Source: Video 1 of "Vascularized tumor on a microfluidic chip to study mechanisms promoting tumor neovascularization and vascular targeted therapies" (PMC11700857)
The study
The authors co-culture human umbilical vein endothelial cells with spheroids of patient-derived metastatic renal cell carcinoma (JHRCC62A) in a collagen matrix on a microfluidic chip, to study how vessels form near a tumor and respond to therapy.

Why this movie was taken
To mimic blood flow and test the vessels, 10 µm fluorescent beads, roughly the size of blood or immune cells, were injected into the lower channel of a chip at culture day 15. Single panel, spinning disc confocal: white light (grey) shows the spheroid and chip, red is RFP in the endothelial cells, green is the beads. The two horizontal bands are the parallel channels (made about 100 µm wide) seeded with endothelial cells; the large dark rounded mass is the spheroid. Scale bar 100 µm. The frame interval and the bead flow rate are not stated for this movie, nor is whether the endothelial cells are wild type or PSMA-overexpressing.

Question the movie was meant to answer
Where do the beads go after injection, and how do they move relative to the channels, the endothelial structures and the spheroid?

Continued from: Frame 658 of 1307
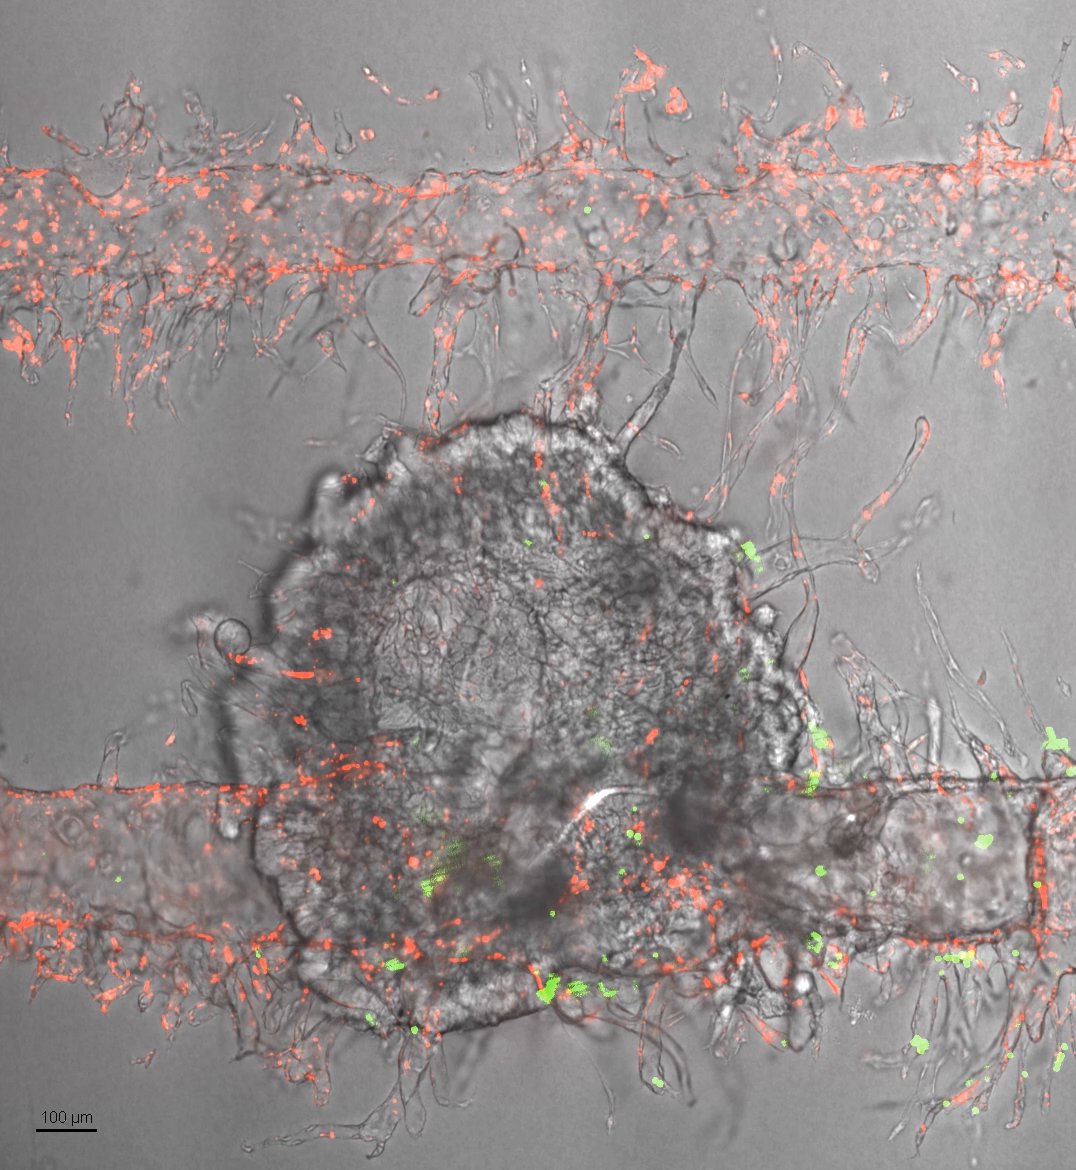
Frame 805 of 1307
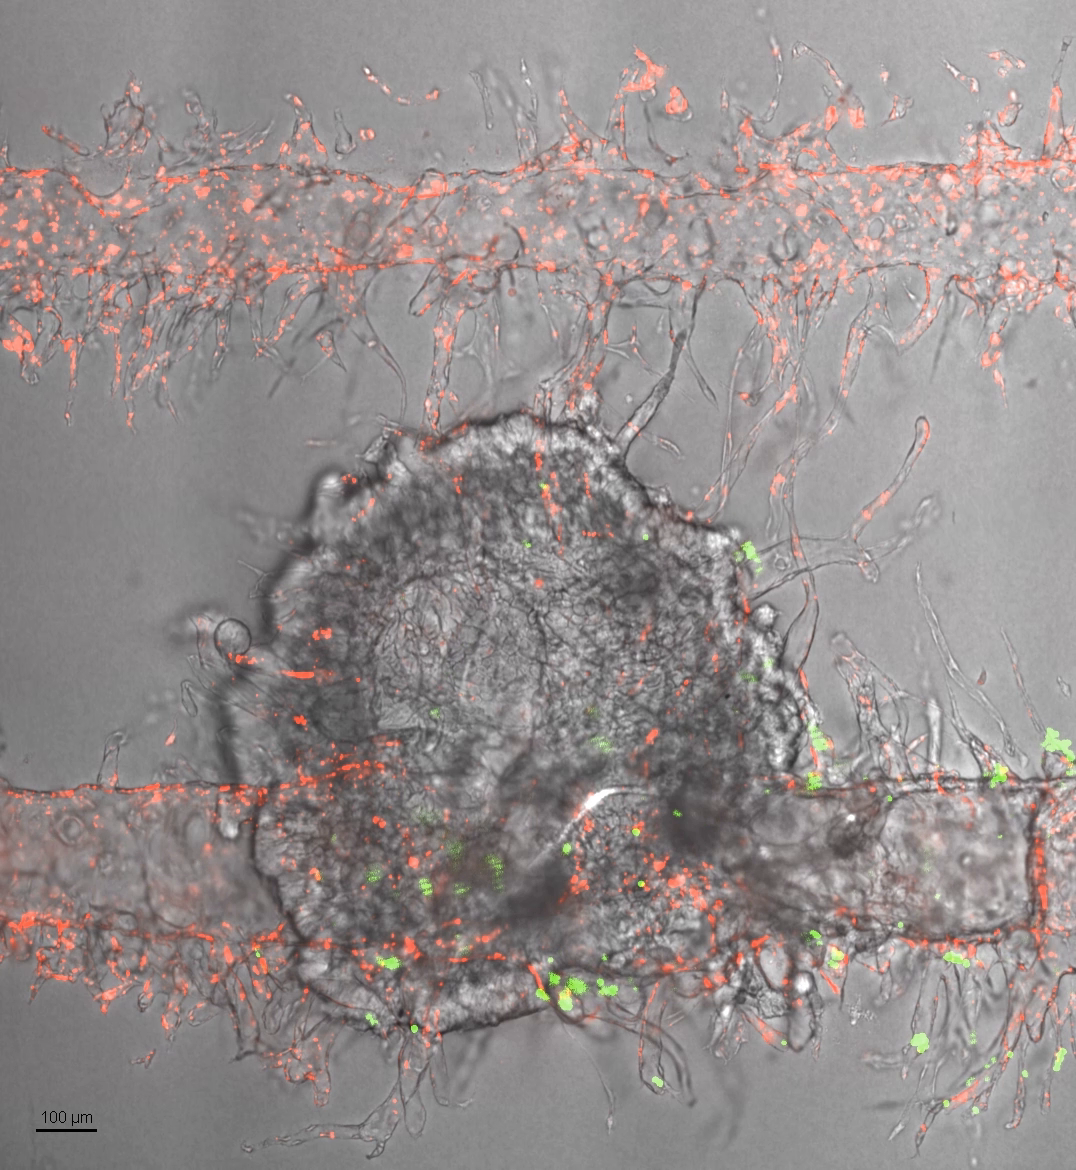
The lower channel's flow wanes through much of this interval and surges near frame 775, and its side pockets rearrange with it. The clump in the channel right of the tumor crosses to overlie the tumor early and then leaves. As flow slows, single beads creep over the tumor's lower part, and in the segment left of it they move only about 90 µm per three frames. At the surge, the grouped beads over the tumor thin to roughly half, so that pocket was loosely held and does exchange.

At the lower edge, the large collection splits midway into smaller clumps, one by a sprout base, without clearing; beads there are probably held in slow flow rather than bonded to endothelium. A single bead on the upper wall left of the RFP-positive band becomes a clump late on, marking another trap, probably a sprout mouth.

The right-margin collections mostly stay put. Over the left mid-tumor, two beads in turn follow much the same path toward the lower channel, one for about 130 µm after a long pause. A shared path suggests a narrow conduit, but its depth is unresolved, so it may run over, under or through the tumor.

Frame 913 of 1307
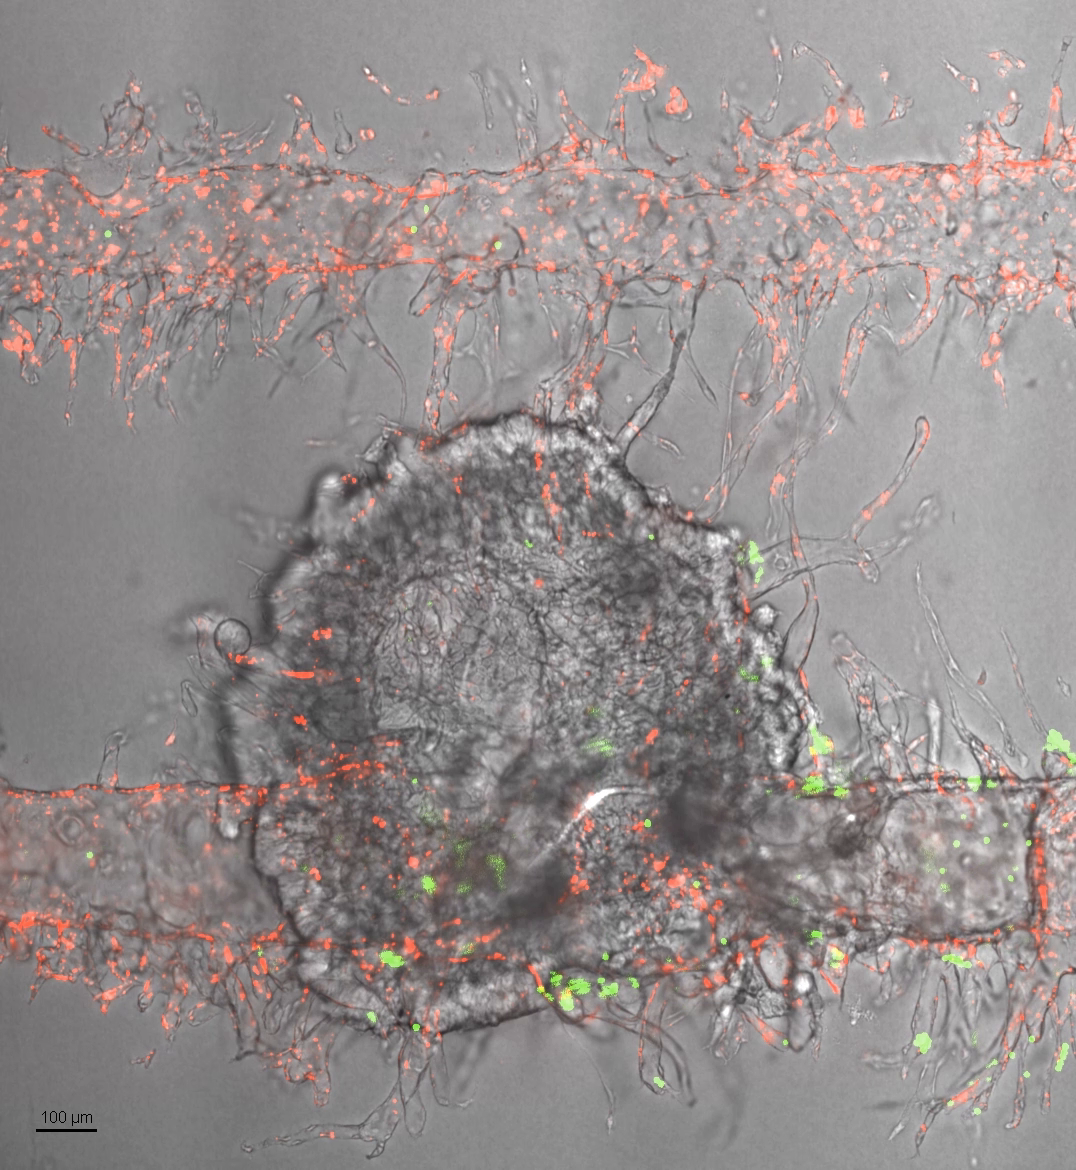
The lower channel receives a new load of mostly single beads while its slow pockets stay partly filled. Right of the tumor the lumen holds only a few moving beads until late, then about ten scattered ones, which drift in from upstream. In those late steps, the clump on the upper wall near the RFP-positive band starts sliding toward the tumor, mostly whole with a small remnant left behind. That trap was therefore loose, but the single beads are a fresh batch rather than its debris.

Where the upper wall meets the tumor, beads thin briefly, then spread along the wall, and the margin group partway up becomes more distinct. This again fits a path that fills faster than it empties.

Lower-edge and sprout clumps mostly hold, while the thinned group over the tumor partly refills. The bead by the upper-tumor RFP-positive strand is no longer visible; it fades as flow slows late on, so a change of depth or focus is as likely as release.

One bead lies left of the tumor. Several beads in the upper channel run leftward, with a brief slip back of about 50 to 95 µm near frame 817, and no crossing is seen.

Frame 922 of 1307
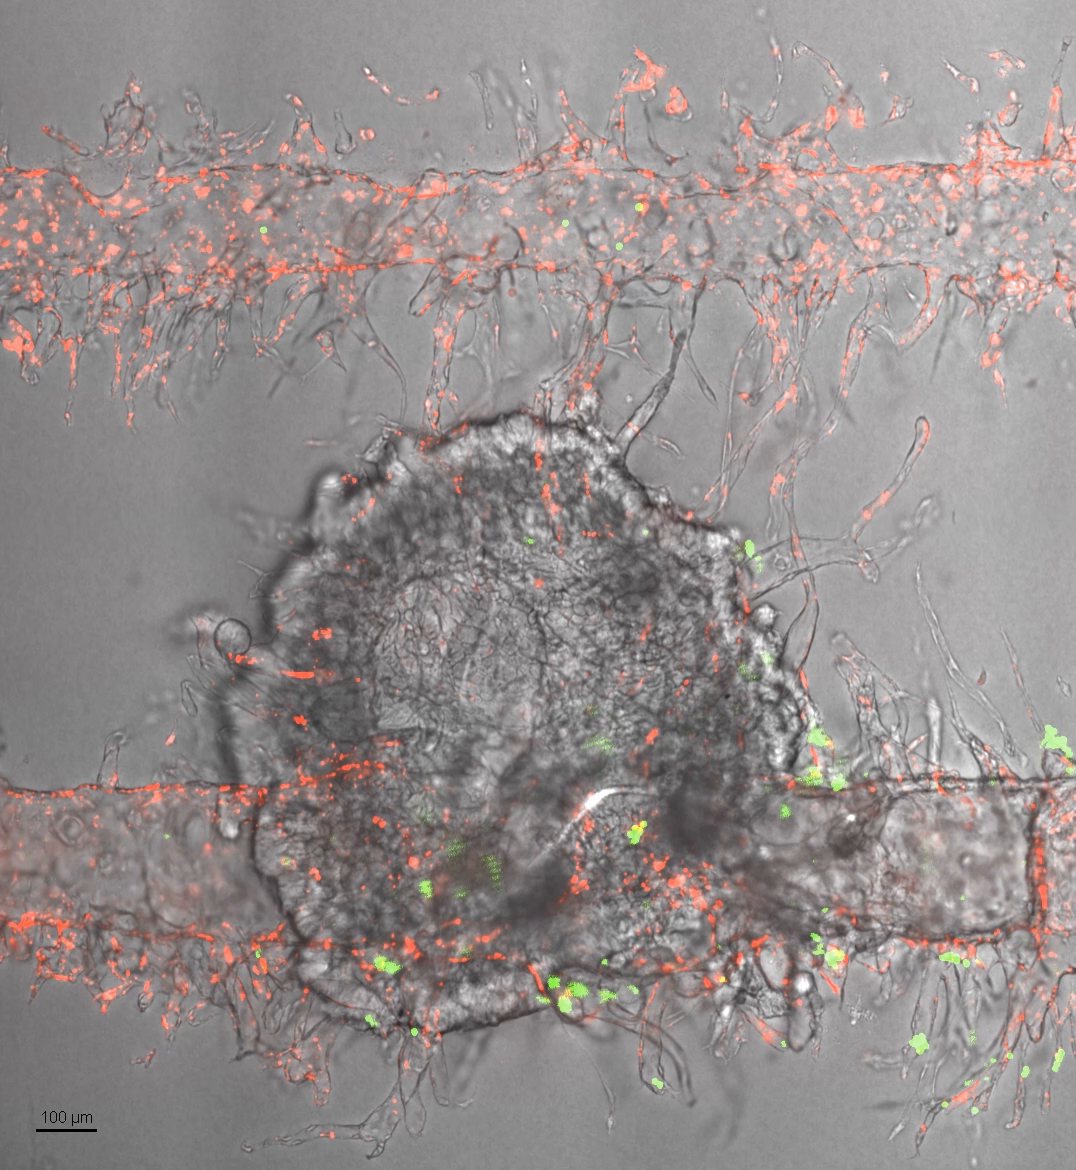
The lower channel clears most of its new load within this short interval, so those single beads were riding in open, flowing lumen. The scattered beads beside the tumor thin out, and several appear briefly in the channel on its far side, which fits the earlier flow direction. The upper-wall clump slides farther toward the tumor and then leaves the wall. Soon after, one group appears in the lumen by the tumor's flank and another over the tumor; either could be that clump, so this trap was only loosely holding it. Trapped beads shift downstream together, so the lower channel's flow is surging.

The upper channel reverses at the same time: four beads, each keeping about the same distance from the walls, move some 60 µm left and then 245 to 440 µm right, the one nearest a wall least. Fluid is carrying them, with net movement opposite to the lower channel. Return through shared ports, or lower-channel pressure pushing the upper column back, would fit, and no bead crosses a sprout.

The upper right margin cluster shrinks, while most sprout clumps hold.

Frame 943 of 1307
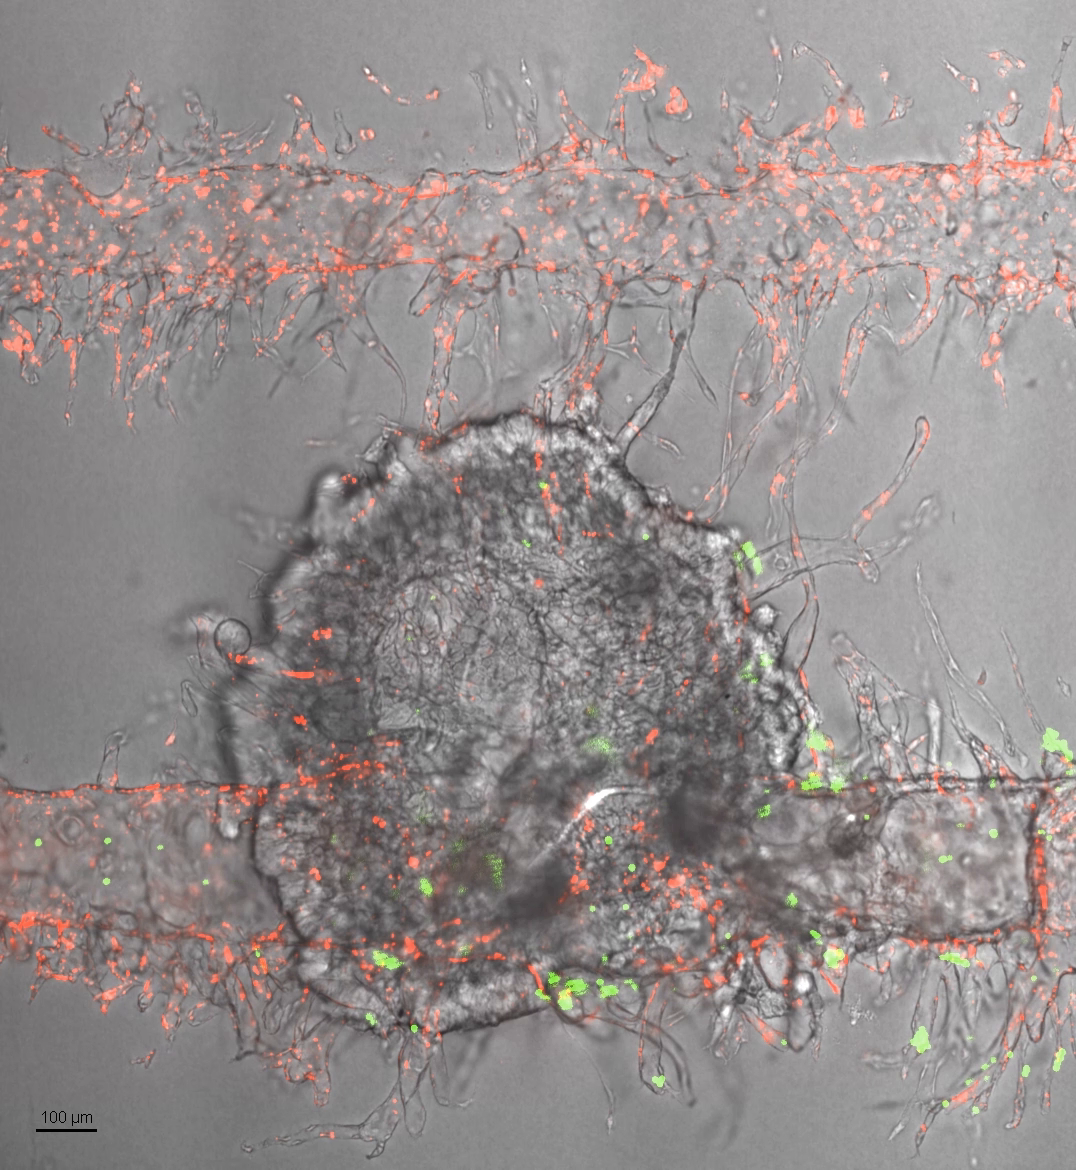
The lower channel keeps perfusing past the tumor: by the end, about five separate beads lie in the segment left of it, with others scattered over it and in the segment to its right. The clump that overlay the tumor leaves almost at once. Two groups now lodge beside the tumor's flank: the one that had just reached it settles below the upper wall, and another moves quickly through the right-hand segment, then stops near the lower wall and holds there. Such abrupt stops suggest slow-flow recesses or constrictions; adhesion is also possible.

The upper right margin cluster enlarges again as a bead moves about 110 µm up just inside the right margin to join it. That is direct evidence of a route along the margin, in or beside the tumor. The group partway along becomes more distinct, and a bead is visible again beside the upper-tumor RFP-positive strand, suggesting a reusable trap or a return to focus.

In the upper channel, beads continue right for about 70 to 110 µm, then turn and leave view leftward. That weakens my return-flow idea and fits fluctuating pressure better. No crossing is seen.

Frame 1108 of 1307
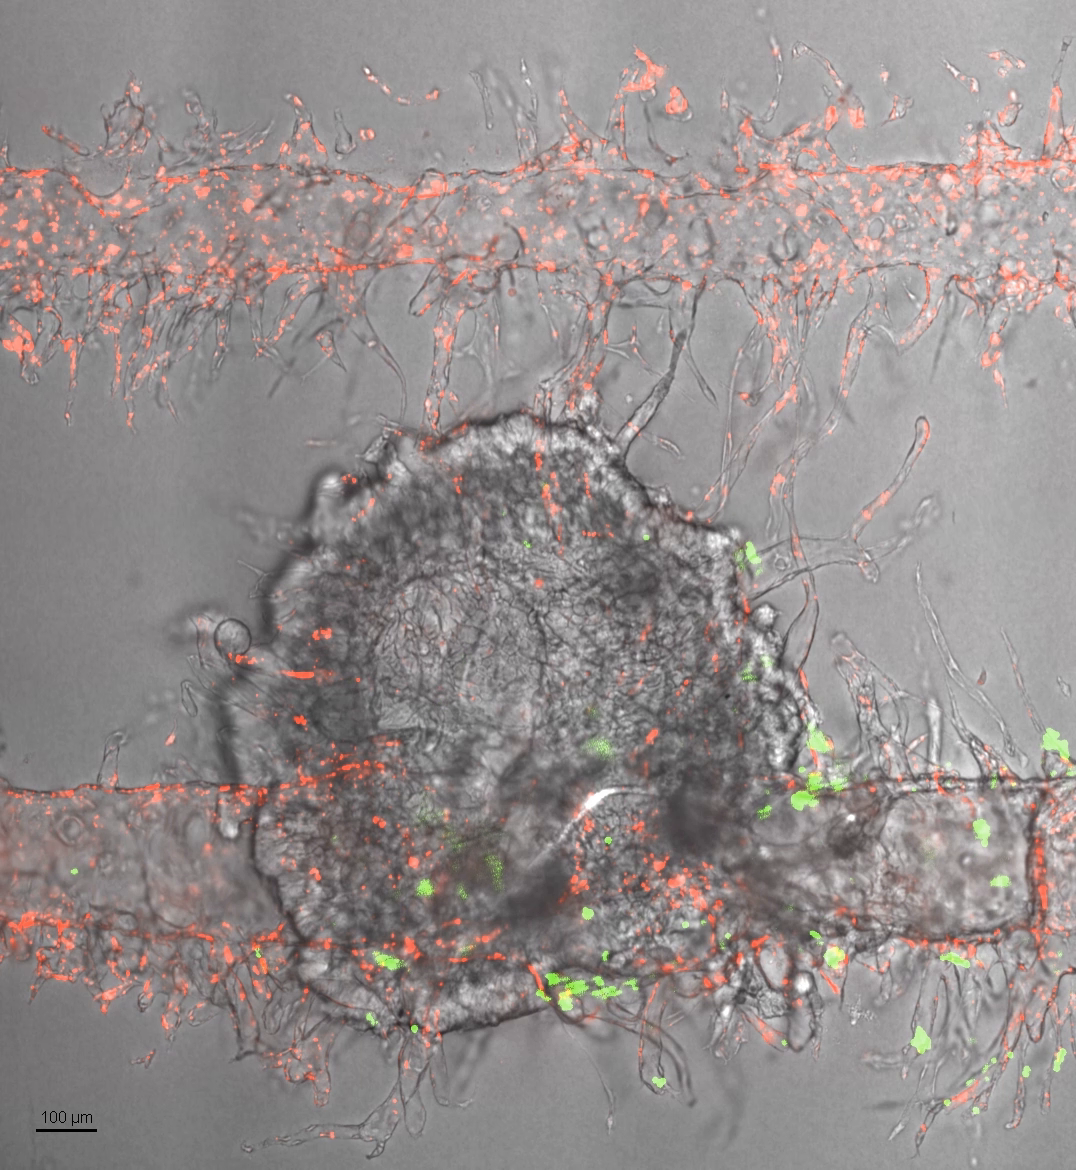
The lower channel keeps flowing in pulses while its side pockets stay loaded. The clump that had stopped at the tumor's flank near the lower wall leaves as flow surges near frame 972, so it was only lightly caught, which argues against firm adhesion; the group below the upper wall stays. Around frame 1006 a large clump with a train of single beads crosses from the right-hand segment: it covers about 430 µm in three frames, then slows sharply over the tumor, drifts on and blurs into the out-of-focus group there. That blurred group is therefore probably fed from the lumen.

Flow then wanes, letting single beads creep over the tumor, and surges again near frame 1070. In the last step two clumps appear beside the RFP-positive band and another joins the collection where the upper wall meets the tumor, probably aggregates delivered from upstream, though release from unseen traps is possible.

The lower-edge collection spreads into a row along the tumor's edge without clearing, and most lower sprout clumps hold, as expected of poorly flushed spaces. The upper right margin cluster shrinks modestly, and the bead beside the upper-tumor RFP-positive strand is again not visible. Fewer beads remain left of the tumor, and no bead is seen crossing between channels.

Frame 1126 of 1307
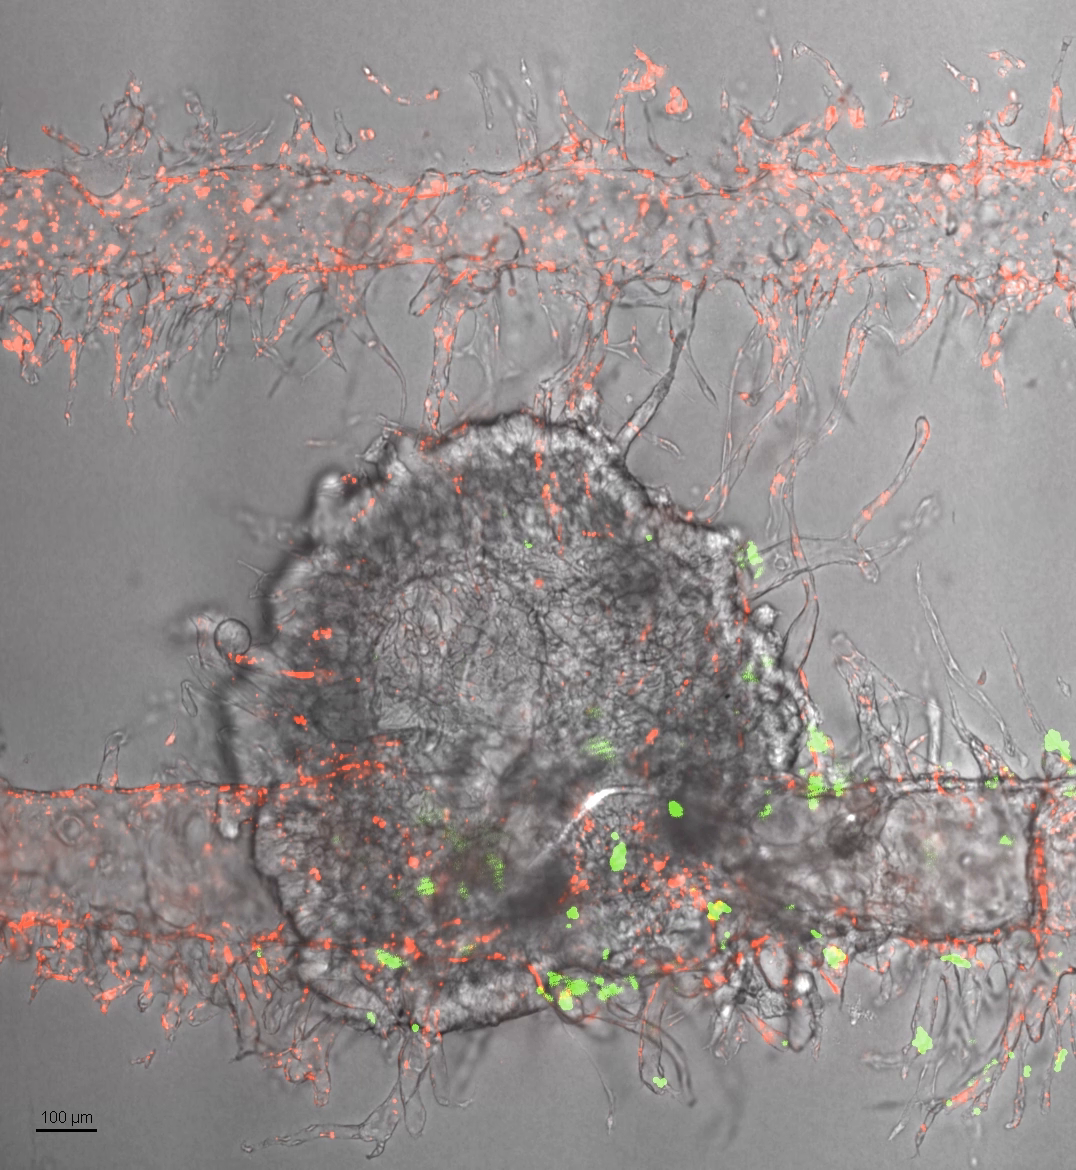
The lower channel carries three bead aggregates into the tumor region together, its clearest flow so far. The two clumps by the RFP-positive band travel roughly 600 and 460 µm toward and over the tumor, and the one I had placed with the upper-wall collection goes about 200 µm, so it was only passing or lightly caught.

The leading clump from the band speeds up as it nears the tumor's dark flank, overtakes the wall clump, then slows. The second speeds up in about the same place, but later. A pressure pulse would have sped both at once, so the lumen probably narrows there, perhaps squeezed by the tumor. The wall clump's slower progress fits drag near the endothelium, although depth could matter too.

Meanwhile the margin, lower-edge and sprout collections mostly hold, so this flow barely flushes them. The clumps pass RFP-positive cells without stopping, which argues against strong adhesion.

